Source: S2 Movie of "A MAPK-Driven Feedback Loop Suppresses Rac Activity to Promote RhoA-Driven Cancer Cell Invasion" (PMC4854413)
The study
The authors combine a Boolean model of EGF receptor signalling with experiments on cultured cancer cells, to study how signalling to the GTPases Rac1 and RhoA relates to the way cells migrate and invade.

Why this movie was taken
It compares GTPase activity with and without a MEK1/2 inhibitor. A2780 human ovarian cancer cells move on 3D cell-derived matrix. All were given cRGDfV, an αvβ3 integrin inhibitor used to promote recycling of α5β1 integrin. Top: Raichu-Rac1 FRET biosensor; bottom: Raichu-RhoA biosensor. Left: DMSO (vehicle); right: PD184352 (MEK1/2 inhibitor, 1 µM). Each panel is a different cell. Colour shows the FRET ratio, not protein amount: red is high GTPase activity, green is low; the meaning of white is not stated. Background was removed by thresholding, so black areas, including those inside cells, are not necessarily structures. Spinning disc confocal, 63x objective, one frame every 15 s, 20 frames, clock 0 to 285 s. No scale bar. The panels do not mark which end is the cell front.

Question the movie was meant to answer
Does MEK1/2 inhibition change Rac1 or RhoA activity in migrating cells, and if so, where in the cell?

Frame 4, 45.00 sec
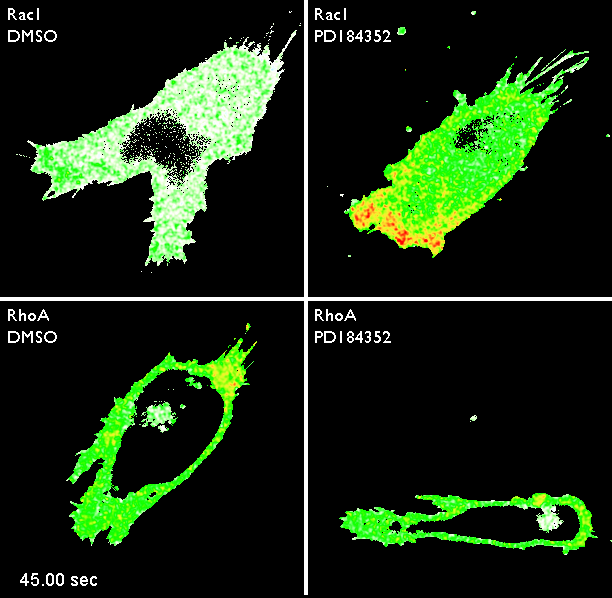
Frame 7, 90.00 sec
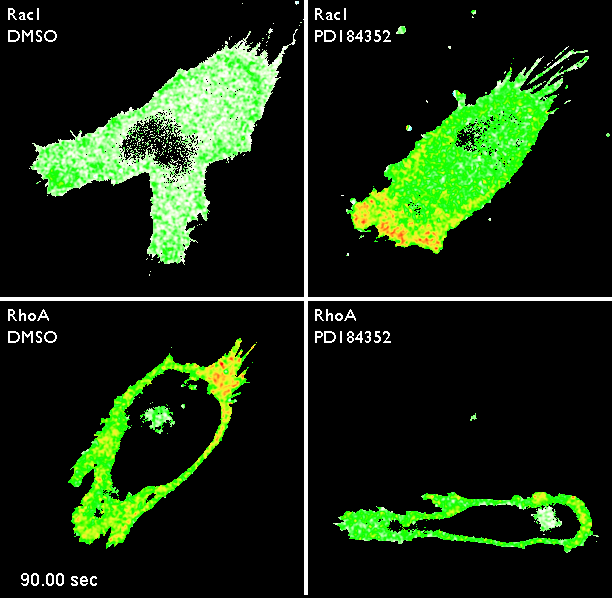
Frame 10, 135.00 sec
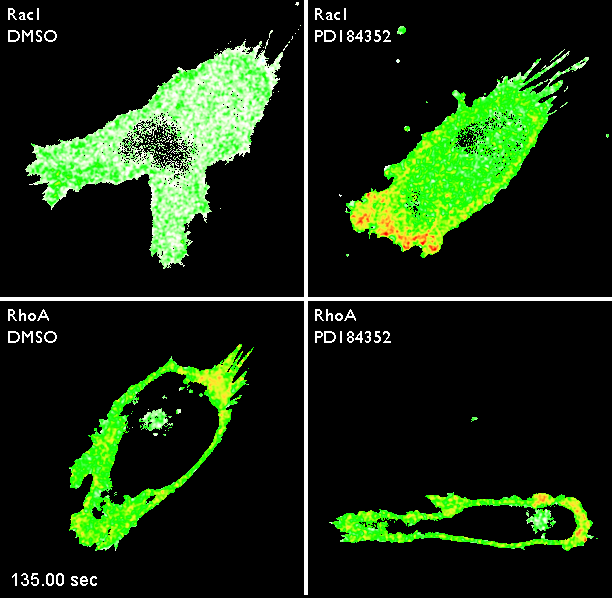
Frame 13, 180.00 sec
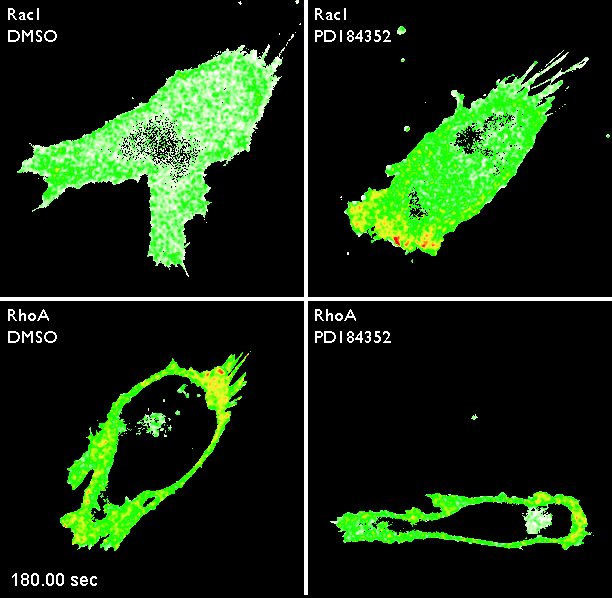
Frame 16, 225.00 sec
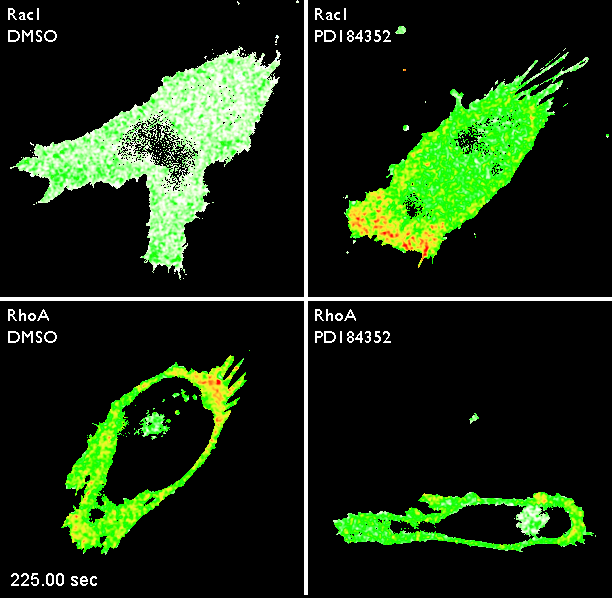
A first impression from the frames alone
The vehicle cell keeps a second, weaker RhoA-active zone at its advancing end, which the MEK-inhibited cell largely lacks late in the movie. Seen: in high-FRET frames of the vehicle cell (3, 5, 12, 18, 20), the advancing lobes and adjoining flank also show local hot spots, although the spiky rear remains the maximum. In late high frames of the inhibited cell (15, 17, 20), the rounded rear rises while the leading tip stays low. Inference: the vehicle cell may be bipolar for RhoA and the inhibited cell more strictly rear-polarised, so MEK-ERK signalling might support the front pool specifically. This bears on the study question better than asking only where the maximum lies. It rests on one cell per condition, and whole-cell swings complicate it.

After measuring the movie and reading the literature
Faint front RhoA signal, weaker with MEK inhibitor
In one untreated cancer cell a small lobe at the moving front shows slightly more RhoA activity than the cell's sides, while in two cells given a MEK inhibitor the front falls below the sides; the paper already reports the front loss, and in the main pair of cells the rear is dimmer too.

The first reader saw a weaker second RhoA-active zone at the advancing end of the vehicle cell, largely missing in the MEK-inhibited cell, and proposed that MEK-ERK supports the front pool specifically. What cannot be tested comes first: there is one vehicle RhoA cell, no recording before and after drug, and only the coloured ratio, so cause is open.

I converted colours to an ordinal score and compared front, flank and rear of the outer ring within each frame. In the vehicle cell the front tenth is above the flanks in 19 of 20 frames, by 0.095 units, roughly 0.03 in FRET ratio. It is one-sided, about a third of the rear excess, near zero in the first six frames and about 0.13 in the last six. With a narrow ring the front-quarter excess vanishes. In the inhibited cell the front quarter is below the flanks in 20 of 20 frames with the standard ring, and in 17 of 20 at the least favourable setting.

Three details fail. The front excess is hardly larger in the named high-FRET frames than in the others (0.12, 0.09), because all zones swing together. The inhibited cell's rear does not rise over its flanks in frames 15, 17 and 20. And it is not clearly more rear-polarised: front minus rear is -0.30 against -0.26, equal early, somewhat different late. In absolute terms the inhibited cell is lower at rear, flank and front (0.29, 0.19, 0.33).

In S4 Movie a second inhibited cell again has its front quarter below the flanks, in 19 to 20 frames, though its extreme tip is not low early. One inhibited cell with Eps8 knocked down has its front above the flanks in 20 of 20 frames. Two of two inhibited cells therefore agree on the sign; the vehicle half rests on one.

The source paper already states the interpretation: RhoA activity 'at the cell front (but not rear) was reduced', citing this movie. Its plots show the leading-edge drop and the Eps8 rescue. No figure I viewed plots the rear. RhoA at both ends of moving cells is also known elsewhere (PMC7380942).

What is left is a caveat: in this pair the rear is dimmer too, so these two cells do not by themselves illustrate 'but not rear'. Cell-to-cell variation could explain it. Low interest.

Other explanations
1. Ordinary difference between individual cells in overall ratio, shape and phase of protrusion (about 35%). For: 1 vehicle cell; cell-wide drop; the published ranges overlap widely; front contrast drifts with time inside single cells. Against: same sign in 2/2 PD cells, opposite in 1/1 Eps8-siRNA cell. Not excluded.
2. Display artefact: cell-wide ratio swings crossing the colour steps. It explains most of the extra red speckle in high-FRET frames (slopes about 1.0), but not the frame-normalised tip excess, present in 19/20 frames. About 10% as the whole explanation.
3. Edge or threshold bias: removing 2 edge pixels leaves the signs of the S2 averages unchanged, but a narrower ring removes the vehicle's front 25% excess, so it can account for part. Included in 2.
4. The inhibited cell is more strictly rear-polarised: not supported in S2; rear minus flank is +0.19 in PD against +0.30 in vehicle, and the S4 PD cell is +0.25.

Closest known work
Nearest is the source, PMC4854413 (opened): same cells and same claim. Left over is only that rear and flank are also lower in the S2 PD cell, 1 against 1 cell.
PMC5134997 (passages opened): review of the same work, lower leading-edge RhoA with MEK inhibitors and a conserved rear role of RhoA in 3D; no profiles in the passages read.
PMC7380942 (passages opened): RhoA at front (with DIA) and rear (with ROCK) in MDA-MB-231 cells; same two-ended pattern, no MEK inhibition in the passages read.
PMC5662599, PMC4766498, PMC3818223 (search abstracts only): RhoA at the front edge of other migrating cells, with high rear RhoA in the first.

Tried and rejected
First segmentation included background and on-screen text; its zone means were discarded. First profile included the perinuclear patch in the PD cell's rear bins and was replaced by an outer ring. Tested and not supported: front hot spots specific to high-FRET frames; rear rising in PD frames 15, 17, 20 relative to flanks; stricter rear polarity in the S2 PD cell. Ring width, edge removal, tip size and axis angle were varied. Positive control: the same measure finds a clear front rise in the Eps8-siRNA cell at all settings. The Rac1 panels were not used as a geometry control.

